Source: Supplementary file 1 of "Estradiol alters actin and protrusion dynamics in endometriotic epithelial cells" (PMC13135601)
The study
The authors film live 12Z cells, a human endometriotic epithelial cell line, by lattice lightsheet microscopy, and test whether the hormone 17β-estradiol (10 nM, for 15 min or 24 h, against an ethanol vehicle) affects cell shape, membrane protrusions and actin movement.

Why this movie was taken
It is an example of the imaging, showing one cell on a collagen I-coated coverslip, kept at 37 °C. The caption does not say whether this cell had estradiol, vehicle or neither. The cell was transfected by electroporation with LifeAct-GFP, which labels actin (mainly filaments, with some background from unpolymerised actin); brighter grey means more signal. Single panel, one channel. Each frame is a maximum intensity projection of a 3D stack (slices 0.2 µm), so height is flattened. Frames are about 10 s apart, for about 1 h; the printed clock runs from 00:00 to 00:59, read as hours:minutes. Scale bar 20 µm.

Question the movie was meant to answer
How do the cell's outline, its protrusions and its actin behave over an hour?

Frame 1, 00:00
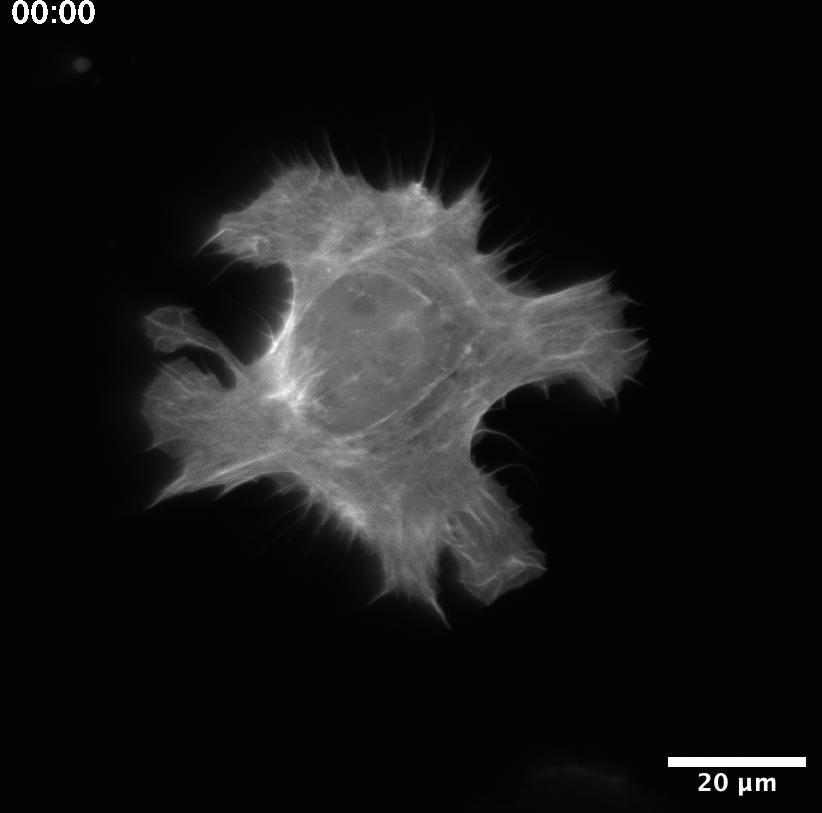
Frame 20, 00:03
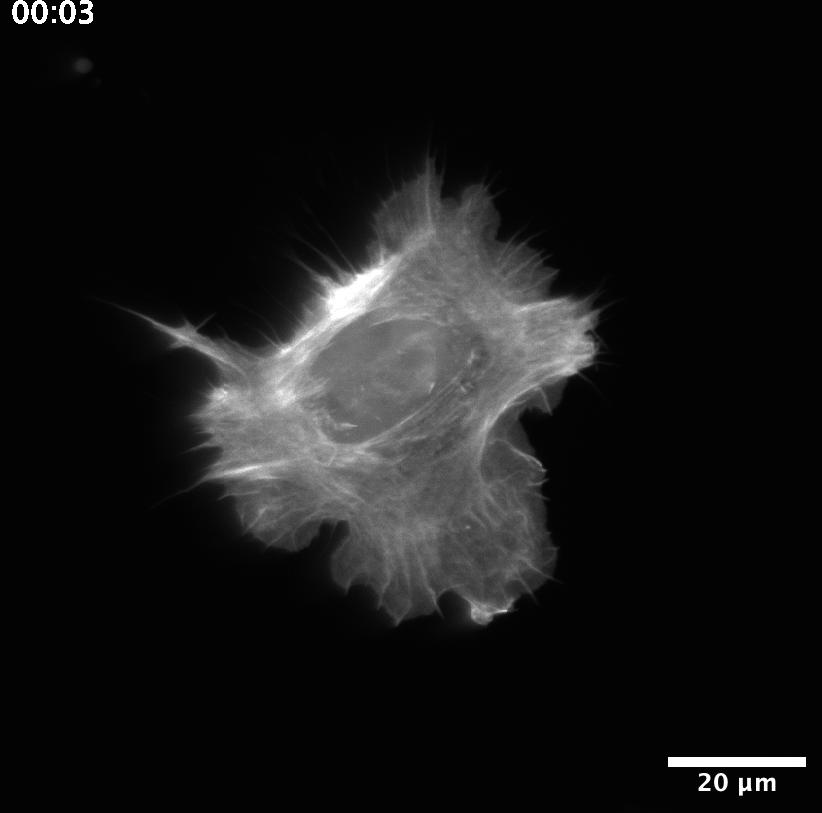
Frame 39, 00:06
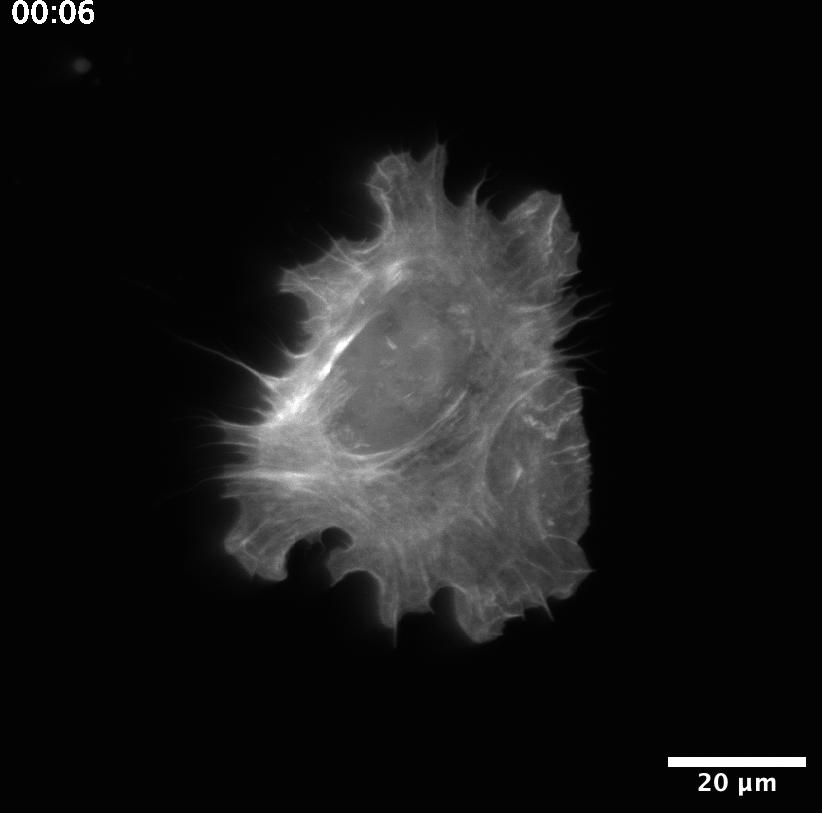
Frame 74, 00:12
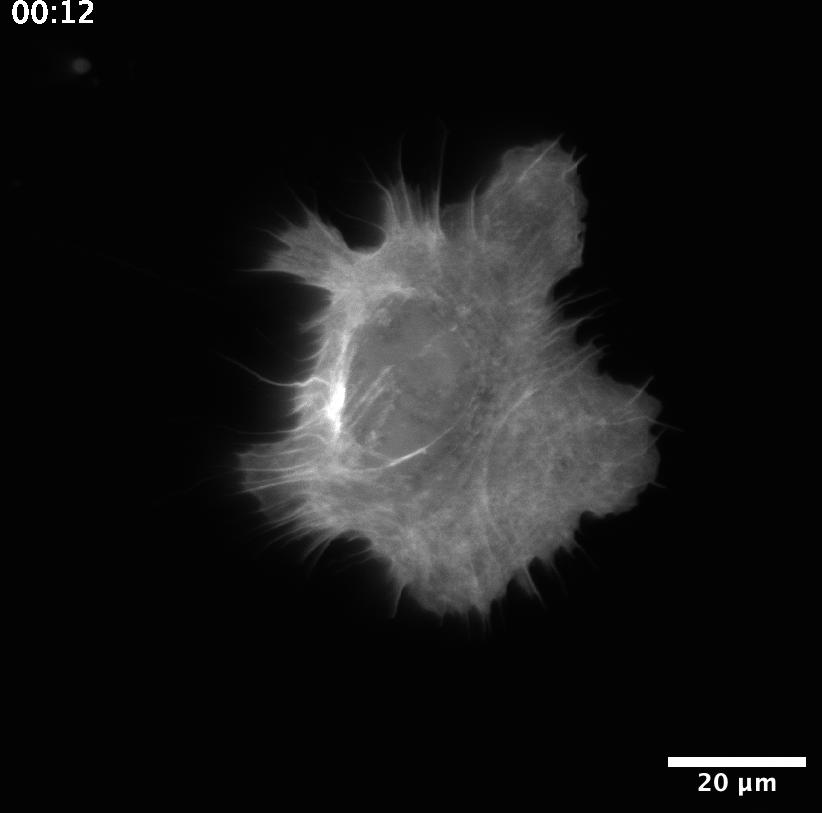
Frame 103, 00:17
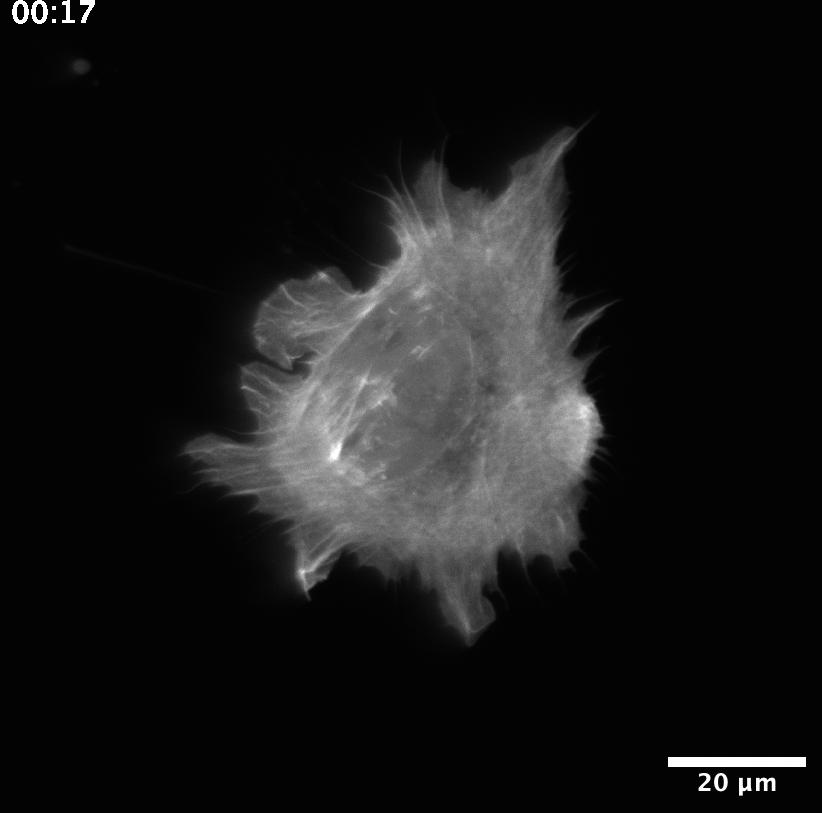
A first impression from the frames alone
A possible organelle cluster sits on the future front side of the nucleus while the outline is still changing fronts. Seen: a patch of small dark holes and speckles lies against the right or lower-right border of the nuclear area in most sampled frames (for example 00:06, 00:11, 00:17, 00:21, 00:34, 00:41). It keeps to that side while the left and right margins repeatedly win and lose. The cell finally shifts toward the lower right. Known: membrane organelles exclude LifeAct-GFP, and in many migrating cells the centrosome and Golgi lie ahead of the nucleus. Inference: an internal axis may already exist at 00:00, so the apparent multipolarity could be edge noise on a stable polarity. The notes judge polarity only from the outline and do not mention this region. One cell gives one coincidence of direction.

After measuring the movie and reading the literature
Dim patch beside nucleus mostly keeps its side
In one filmed endometriotic cell, a dim speckled patch stays mostly on the right of the nucleus while the outline changes around it, but whether it contains organelles or foretells movement cannot be told from this single cell, whose shift was mostly the opposite side pulling in as it shrank.

What would decide this finding could not be done: there are no organelle markers, no single slices and no second cell. Whether the patch is an organelle cluster, and whether it sets direction, is therefore untested. What can be checked is where it sits and how this one cell moves.

A dim, mottled zone does lie beside the nucleus and mostly keeps to the right. The darkest direction in a ring round the nucleus averages 3° from right through frame 277, though the bright left flank inflates this. Compared with cytoplasm farther out in the same direction, the right sector is 4-9% dimmer and is lowest in 35 of 70 samples; disturbing the hand-drawn outlines leaves it lowest in 47% against 12.5% by chance. A compact dark spot persists over frames 32-129, deeper than nearly all control spots. Other measures are weaker. An unguided blob search puts only 60% within 60° of right, fine holes show no right-side peak, and the spot fades around frames 126-160. So I confirm a dim zone, not a nest of vesicles.

As a forecaster its record is mixed. The cell's next movement falls within 45° of the patch in 7 of 11 five-minute windows, better than chance, but 2 of 5 ten-minute windows; the nucleus scores 4 of 11 and 2 of 5. A fixed rightward axis does nearly as well. The whole-hour shift is one event, 15° off by one measure of the starting angle and about 60° off by another. Reversals in between neither prove nor refute a stable axis beneath a noisy edge.

The shift is mostly contraction: 83,690 pixels lost against 38,761 gained, although the lower-right edge does advance 18 µm. The authors note that many imaged cells lost area, perhaps from light or electroporation. In the isosurface the nuclear hump drops to a low sheet with no large cavity. Ordinary actin-poor juxtanuclear cytoplasm, possibly holding organelles, is enough. The paper's membrane stain shows puncta by the nucleus in two other cells, without an evident actin hole.

The paper does not discuss an internal axis. The wider question has been tested with markers in RPE1 cells: the nucleus-Golgi axis aligns with movement, but its initial angle does not predict escape. Only the single-cell description is left as new.

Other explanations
(a) Organelle/centrosome cluster marking a pre-existing front that biases the later shift (first reader): about 10%. For: mostly constant side; 7 of 11 five-minute cell windows; ring angle within 15° of the net shift. Against: nucleus only 4 of 11; blob start angle 60° off; a fixed axis does nearly as well; mostly loss of area. In RPE1 cells the initial nucleus-Golgi axis did not correlate with escape direction. Needs many cells.
(b) Thickness or actin contrast only, no organelle needed: about 30%. For: bright left flank; the isosurface shows the nuclear hump dropping into a low flat sheet, with no large cavity, on the side I match by eye to the 2D right. Against: the right sector is 4-9% dimmer than farther out in the same direction, and a compact spot persists about 98 frames.
(c) Noise, compression or display artefact: about 5%. Against: tracked spot versus controls and jitter test.
Fig. 1b bears on the organelle part both ways: CellMask puncta cluster by or over the nucleus in 2 of 2 other 12Z cells, but no dark LifeAct hole is evident there at figure resolution.

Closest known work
Nearest, opened: PMC8963884. RPE1 cells with nucleus and Golgi markers: the axis aligns with migration (-10 ± 33°, 17 cells) but the axis at t=0 does not correlate with escape direction; alignment begins about 2 h before escape. Same: internal axis versus future direction. Differs: markers, many cells, hours, RPE1. Left as new here: only that one unlabelled 12Z cell has a dim juxtanuclear zone mostly on one side for about 45 min.
PMC7463699 (opened by keyword): its introduction states that rearward nuclear movement lets MTOC and Golgi lie at the cell centre. Same geometry; no unlabelled patch in the passages read.
PMC13703101 (opened by keyword): 12Z migration; nothing on Golgi or centrosome in the passages returned.
PMC9179490 (abstract only): Dictyostelium centrosome preferentially behind the nucleus.
PMC5898915 (abstract only): endothelial cells polarise and move without centrosomes.

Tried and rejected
Fine dark-hole map: no clear right-side peak. Unguided darkest-blob search: 60% right-side, contaminated at the nuclear border (a full-size version, a check, gave no output). Patch angle as forecaster: mixed, 7 of 11 to 1 of 3 windows depending on window and on cell or nucleus. Nucleus-to-cell-centroid direction as the cause of the angle: it wanders (61° at f1, 12° at f76, near 180° at f166) while the patch does not, so the patch does not simply follow the centroid. My earlier claim that the front hardly advances was narrowed: the right border barely moves after f61, but the lower-right edge gains 18 µm over the hour. Literature search for unlabelled LifeAct-poor zones as organelle proxies: no relevant hit.

